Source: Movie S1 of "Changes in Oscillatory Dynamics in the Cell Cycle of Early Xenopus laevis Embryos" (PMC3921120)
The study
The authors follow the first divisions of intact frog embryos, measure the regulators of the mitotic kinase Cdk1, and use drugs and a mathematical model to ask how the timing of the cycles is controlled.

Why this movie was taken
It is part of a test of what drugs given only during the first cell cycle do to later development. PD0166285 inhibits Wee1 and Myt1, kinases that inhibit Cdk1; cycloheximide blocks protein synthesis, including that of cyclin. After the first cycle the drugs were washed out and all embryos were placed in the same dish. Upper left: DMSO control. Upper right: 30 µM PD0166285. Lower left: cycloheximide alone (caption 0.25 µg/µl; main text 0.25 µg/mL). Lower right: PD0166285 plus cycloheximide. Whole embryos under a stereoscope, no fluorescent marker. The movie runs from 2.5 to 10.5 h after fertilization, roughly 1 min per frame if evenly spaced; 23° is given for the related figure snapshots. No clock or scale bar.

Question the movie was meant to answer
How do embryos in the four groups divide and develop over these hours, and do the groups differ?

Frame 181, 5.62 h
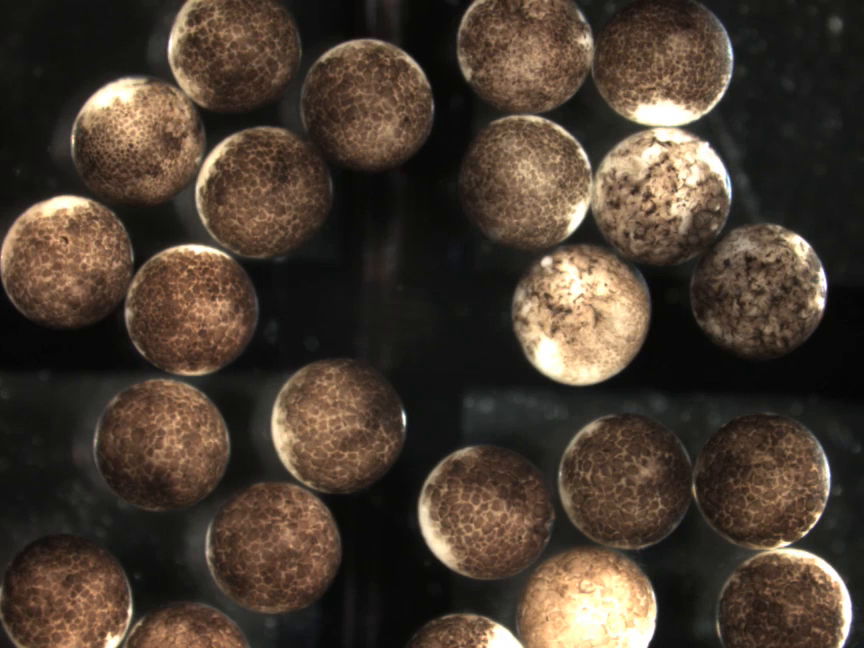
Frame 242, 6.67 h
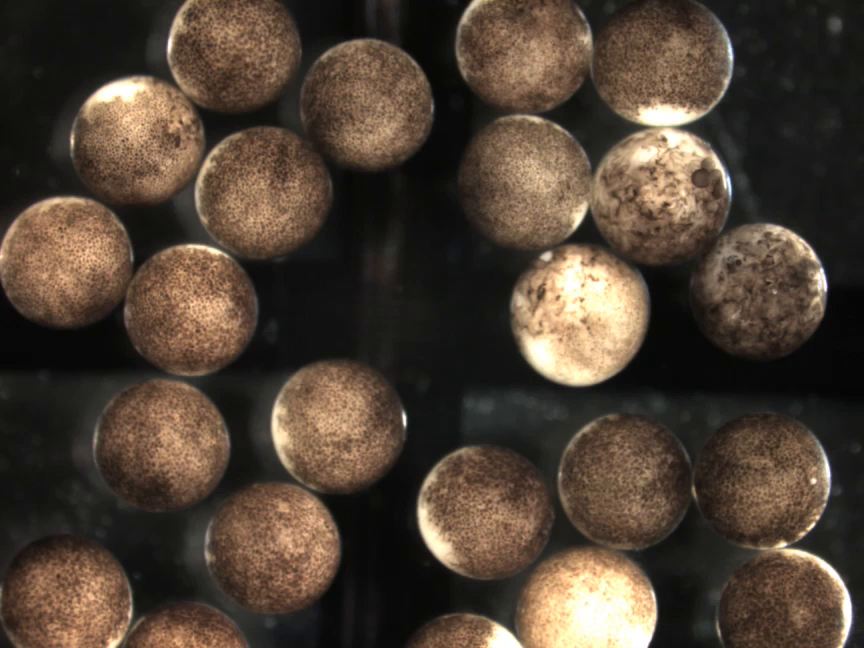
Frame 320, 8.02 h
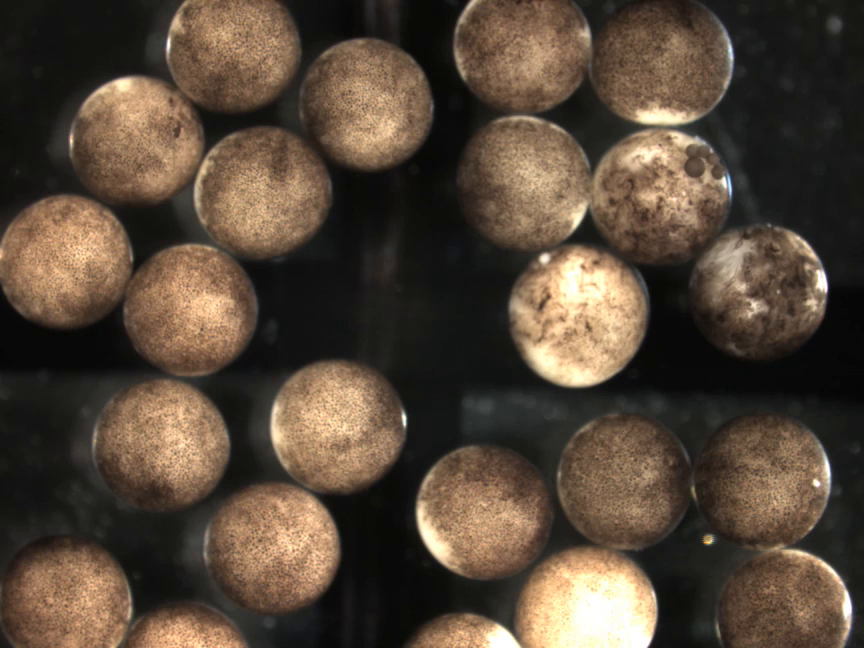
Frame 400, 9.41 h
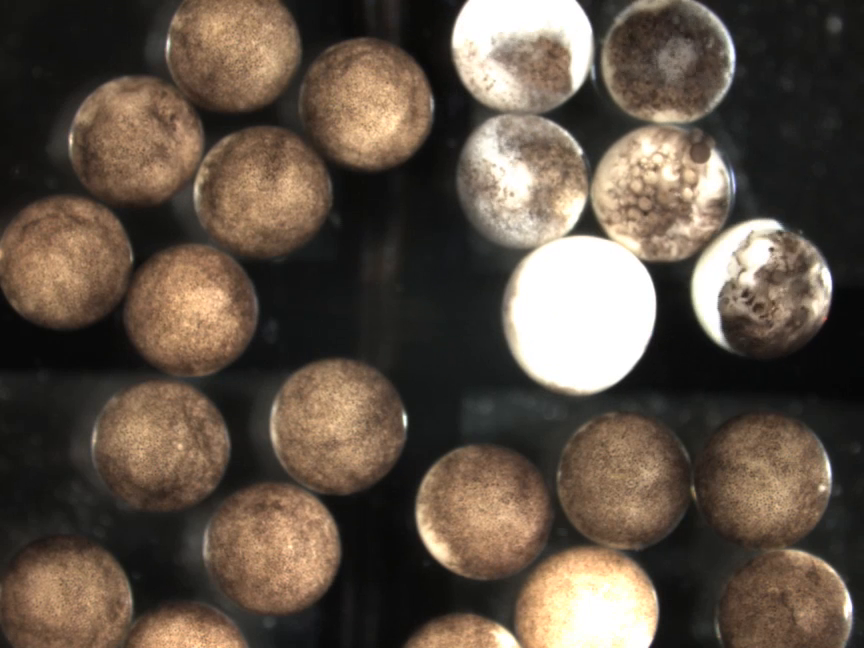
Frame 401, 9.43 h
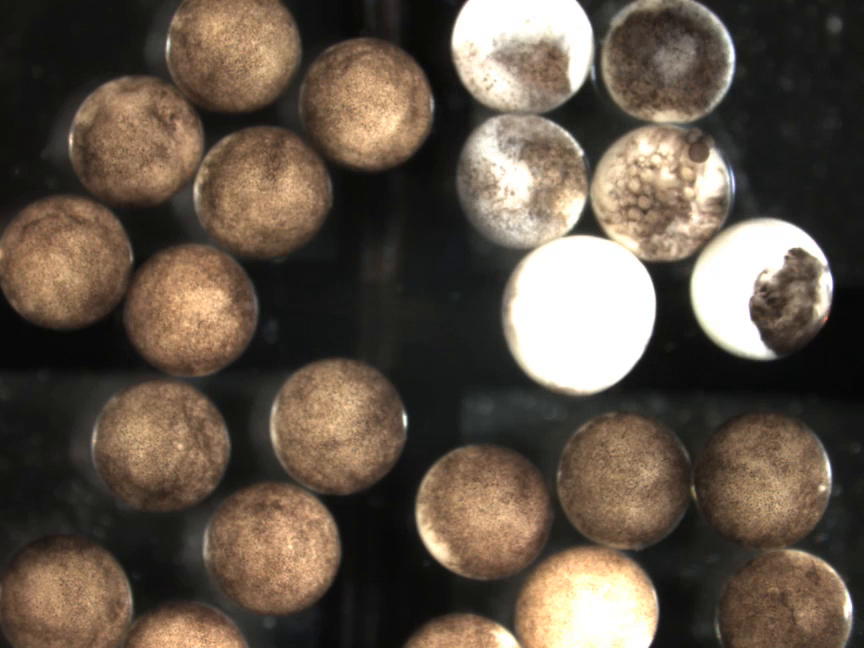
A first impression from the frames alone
A few large dark cells or fragments appear to stop dividing and outlive the embryo. Seen: smooth, evenly dark round bodies stand out from about 5.6-6.2 h, far larger than normal blastula cells of that age. About three or four remain visible, keep roughly the same size, and are still round at 10.5 h after most of their embryo has dissolved. Rounded dark cells lie in the same lower flank at 4.25-4.54 h, but continuous identity is a guess. Inference: they may be anucleate or arrested cells or cytoplasts, which neither divide nor enter the death program. Persisting while their surroundings lyse suggests that the medium alone does not burst every membrane. They could instead be pigment-rich exudate droplets.

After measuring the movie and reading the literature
Undivided, cell-sized dark spheres outlast a dying frog embryo
In one badly dividing frog embryo, four loose dark spheres, the largest followed for almost four hours without dividing, are still round about an hour after most of the embryo beneath them has dissolved.

What these spheres are cannot be settled here: no stain shows a nucleus, a membrane or life. What can be settled is that they exist, last and move.

The dark cluster occurs in 1 of 3 irregularly cleaving PD0166285 embryos, and in 0 of 15 regular embryos scored. Its largest sphere is recognisable by about 5.4 h. A frame-by-frame fit keeps it at 21.5-22 px from 6.65 to 10.5 h; the same fit reads 18 px when its volume is halved artificially, so an equal division would have shown. Meanwhile cells of regular embryos in all groups become far finer. The embryo breaks into pale spheres at about 9.1-9.8 h and clears; the dark spheres stay round to the end.

Two parts of the first reading are too strong. About five bodies are present at 8 h and four at the end; the fifth leaves view near 8.16 h and may be hidden, fused or burst. Nor are they sole survivors, as a grey clump also remains.

The new mechanical point is that they slide. Between frames 240 and 340 the large sphere moves about 16.5 px, while four surface patches move under 5 px; the method under-reads by up to a third, which does not close the gap. Later they re-order into a chain. They are loose, probably beneath the vitelline envelope (inferred). Their size resembles cells at 4.2 h, so I infer blastomeres or large pieces that left the cleavage cycle early, but no parent cell could be followed. Shed fragments remain a serious rival.

Support from other embryos is thin: one white undivided body on the pale faulty embryo and one dark spheroid of unknown origin in the right one. The disc detector separates this embryo from the regular ones but overlaps slightly with the pale one, through small pigment patches. The three regular PD embryos have no cluster, so the drug is not shown to be its cause.

Outliving the embryo does not show escape from a death programme. Early isolation, or inert dead cells, would suffice. It is mildly notable because the medium is 0.1X MMR and dissociated Xenopus cells autolysed at once in 0.1X Steinberg's (PMC2733083), the nearest known case.

Fig 7G prints these bodies at 10 h 20 min without comment. What is left as new is their early detachment, constant size and persistence in one embryo. DNA staining and dye exclusion would decide.

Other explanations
1. Membrane-bound cytoplasmic fragments or exudate, never whole cells (about 25%). For: unequal sizes, near-perfect roundness, pale round bodies with highlights beside A at 5.4-5.7 h. Against: even pigment, early-blastomere size. Not excluded.

2. Pigment or yolk droplets with no membrane (about 7%). For: no membrane stain. Against: touching bodies keep outlines and do not visibly coalesce over the last hour; but the missing fifth body could be a fusion or burst. Medium is 0.1X MMR; dissociated Xenopus cells autolysed at once in 0.1X Steinberg's, which equally counts against unprotected living cells.

3. Large cells of this embryo that are not special. For: at 9.1-9.8 h it shows many pale round bodies of similar size, and a grey central clump also lasts to 10.5 h. Against: the pale ones mostly vanish in under an hour. Size alone therefore proves little.

4. Optical artefact or debris (under 3%). Against: they move, overlap and re-order over hours.

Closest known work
Nearest: PMC2733083 (opened, passages). Damaged Xenopus embryos dissociate at MBT; loose cells lie in the perivitelline space and blastocoel; embryos lyse in 0.1X but not 1X Steinberg's; colchicine causes pre-MBT dissociation. Same: loose cells at a dying embryo. Left as new: a few bodies loose hours before lysis that stay round in dilute medium after it.

PMC3170402 (opened, passages): Gas2-injected blastomeres stay large and undivided. Differs: injected, still in the embryo, no outliving in what I read.

PMC2176066 (opened, one passage): Wee1 overexpression gives fewer, larger cells and apoptosis, and cites loss of nuclei with cyclin E. Differs: no loose survivors there.

PMC3360639 (opened, passages): Geminin-depleted cells arrest in G2, larger than neighbours, then disintegrate.

PMC8836137, PMC7813684 (abstracts in search only): fragments in the perivitelline space of human and bovine embryos.

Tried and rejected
Tracing A to a dividing cell at 4.2-4.7 h: identity fails before about 5.2-5.4 h. Tracker before frame 190: unstable, not used for size. Control cell size by spectrum: peak picks up shading. First disc search returned nothing. In its replacement the pale faulty embryo's top score (4.9) overlaps the cluster's lowest (4.8); the positions show small pigment patches. Its bright score cannot find the white body (regular embryos reach 8.2), so that body rests on inspection and a profile. Surface-motion method under-reads known shifts. Late lightening as pigment loss: confounded by saturation. 'All bodies persist': rejected, 4 of about 5. Death-escape as main reading: untested.

